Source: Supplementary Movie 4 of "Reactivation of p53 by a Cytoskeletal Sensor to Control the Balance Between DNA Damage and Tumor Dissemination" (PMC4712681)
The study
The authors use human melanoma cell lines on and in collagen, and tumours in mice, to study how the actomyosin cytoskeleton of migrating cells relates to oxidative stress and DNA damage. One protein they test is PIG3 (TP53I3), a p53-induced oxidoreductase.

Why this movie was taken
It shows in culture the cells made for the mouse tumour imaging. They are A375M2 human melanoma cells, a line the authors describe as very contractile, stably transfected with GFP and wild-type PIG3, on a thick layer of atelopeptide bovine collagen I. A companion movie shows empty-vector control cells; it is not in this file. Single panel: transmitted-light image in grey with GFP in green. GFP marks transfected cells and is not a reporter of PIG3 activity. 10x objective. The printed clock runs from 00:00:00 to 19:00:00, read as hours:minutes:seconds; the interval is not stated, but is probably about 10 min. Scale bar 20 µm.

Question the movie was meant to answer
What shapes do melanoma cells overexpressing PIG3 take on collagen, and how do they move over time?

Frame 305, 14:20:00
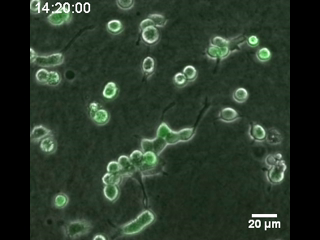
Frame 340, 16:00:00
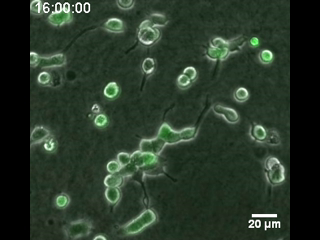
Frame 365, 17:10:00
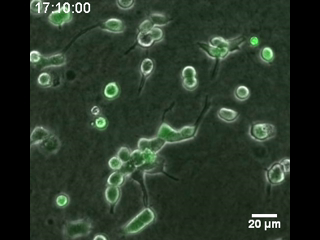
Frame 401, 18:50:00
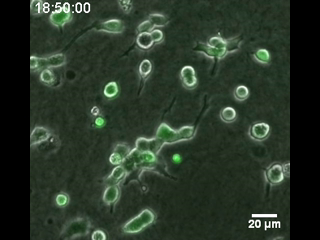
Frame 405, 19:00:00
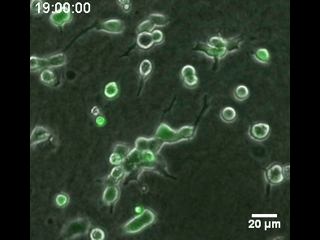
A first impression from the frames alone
A surviving melanoma cell probably engulfs its dead partner hours after the partner lysed. Seen: the partner lost its GFP and collapsed to granular debris at 11:00-11:10, and the intact cell stayed beside it for more than 5 h without covering it. Between 16:50 and 17:10 the intact cell's edge curves round the debris. From 17:50 a single bright outline encloses dark granular content in a wider cell, which persists to 19:00. Inference: phagocytosis by a tumour cell, with a long delay and then a fast step. The delay suggests a late-appearing eat-me signal or a change in the eater. Overlap in projection is not excluded.

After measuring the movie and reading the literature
Melanoma cell draws in a dead neighbour's remains
About five hours after a melanoma cell burst beside its neighbour, the neighbour pulled in the leftover debris within about 80 minutes and its outline grew by about half, which looks like a tumour cell eating a dead sibling, a behaviour already well described.

What would prove engulfment, a z-stack or an acid-sensitive dye, cannot be had from this file. The count is also small: of five dead remnants followed beside a living neighbour, one was taken in (1 of 3 here, 0 of 2 in the empty-vector movie).

In that one case the reader's observation holds. In a pair of PIG3-expressing melanoma cells near the right edge, one cell blebs, becomes granular, swells and abruptly loses its GFP between 11:00 and 11:20, as a ruptured membrane would produce. Its granular remnant lies beside the intact partner for more than five hours without being covered.

From 16:30 the remnant shifts toward the survivor, whose near edge bulges; by 17:00-17:30 a faint outline continuous with the cell runs round the debris; by 17:50 a single bright outline remains. The outer debris edge travels about 8 um in 80 min, and texture where the debris had been falls from 7.7 to 2.5, near the background of 1.4, until the movie ends. The cell's far side stays put, so it did not simply walk over the remnant. Its outlined area rises by 51%, while five other cells measured alike change by -10% to +7%.

Two measurements do not help the reading. The variation in brightness inside the cell does not rise, though its darkest parts get darker. GFP rises, but also around cells without debris.

Overlap in projection is the main worry. Elsewhere in this movie a cell blebs across a ghost and the ghost then reappears; here the debris moves inward and does not return within 70 min. I put engulfment at about 75%, with debris held against the cell's top or underside as chief rival.

The delay claim is not supported. The other four remnants stayed uneaten for about 1.7, 4, 12 and 16 h, so a low chance of engulfment per hour explains the wait as well as a late eat-me signal. No cause was tested and nothing links it to PIG3.

The source paper does not discuss engulfment in the passages searched, nor show it in Fig. 7 or Supplementary Figs 4 and 6. The behaviour is established: melanoma cultures take up dead cells of their own kind (PMC10453162), and live fibroblast-line cells have been filmed pulling in and wrapping dead peers, whose membranes rupture before uptake (PMC6796833). What is left as new is one timed example after spontaneous death.

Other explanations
1. Debris pulled or compacted onto the top or underside of the cell without closure: about 20%. For: no z data; a low-contrast ghost would be hidden by a bright rounded cell; interior SD unchanged. Against: cup outline, enlarged outline, no reappearance in 70 min.
2. The survivor simply spread or moved over the debris: about 4%. Against: its far edge stayed still and its near edge advanced about 4 px while the debris edge moved about 10 px.
3. Debris detached or dissolved and the cell changed shape by itself: about 1%. Against: the debris edge moves steadily toward the cell over 80 min.
4. Entosis (a live cell entering another): excluded in practice; the partner had lost GFP and collapsed 5 h before.
5. Focus, drift or encoding artefact: unlikely; drift under 1 px, and the nearby dark spot and background texture are unchanged.
6. A PIG3 effect: cannot tell; 1 of 3 remnants against 0 of 2 in control is no difference.

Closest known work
Nearest: PMC10453162 (opened at passages): twelve melanoma cultures tested for uptake of heat-killed cells of the same type; 2.2-13.0% cell-in-cell structures in adherent cultures after 5 h. Same: melanoma eating dead melanoma. Differs: fixed endpoint, added heat-killed cells, no timing of single events.
PMC6796833 (opened in full): live NIH3T3 and L929 cells engulf dead peers; movies show the corpse touched, pulled in and wrapped by a cup; membrane rupture precedes uptake; uptake rises with co-culture time. Same: the sequence seen here. Differs: mouse fibroblast lines, induced death.
PMC9632905 (opened at passages): live imaging of engulfment by senescent tumour cells; differs in using untreated cells as prey and doxorubicin-treated MCF-7 eaters.
PMC7648987 (opened at passages): senescent cells engulf necrotic cells about as often as viable ones.
PMC6695441 (opened at passages): asks the same of 21 normal cell lines; its abstract says all were capable.
Left as new: only one timed example after spontaneous death, in A375M2 with PIG3 on collagen. A PIG3 plus phagocytosis search showed no link in titles or abstracts; a search on delay gave nothing closer.

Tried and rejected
A first outer-edge threshold did not follow the edge cleanly: it read 272-278 after closure and saturated for a comparator. Replaced by contiguous column SD and texture, which still registers debris left beside other cells. GFP as a test of uptake was dropped: it rises around cells without debris too. Interior SD did not rise after uptake. Looked for repeats in the same movie: the upper-left survivor stayed beside small debris from 15:20 to 19:00, texture 8.3 to 10.9; the left ghost (formed about 17:20) was overlapped and then reappeared; the lower-right pair has a GFP-poor partner and no clear uptake and is not counted; the remnant near (98, 110) sits beside a cell that is itself shrinking and is not counted. The first crop of the right-hand ghost in Movie 3 was misplaced and redone. Texture around the left debris in Movie 3 drops from 14.1 to 8.3-10.2 while the debris stays visible, so slow breakdown there is possible. Cell-in-cell-like bodies in Movie 2 may be cells riding over one another; unresolved.

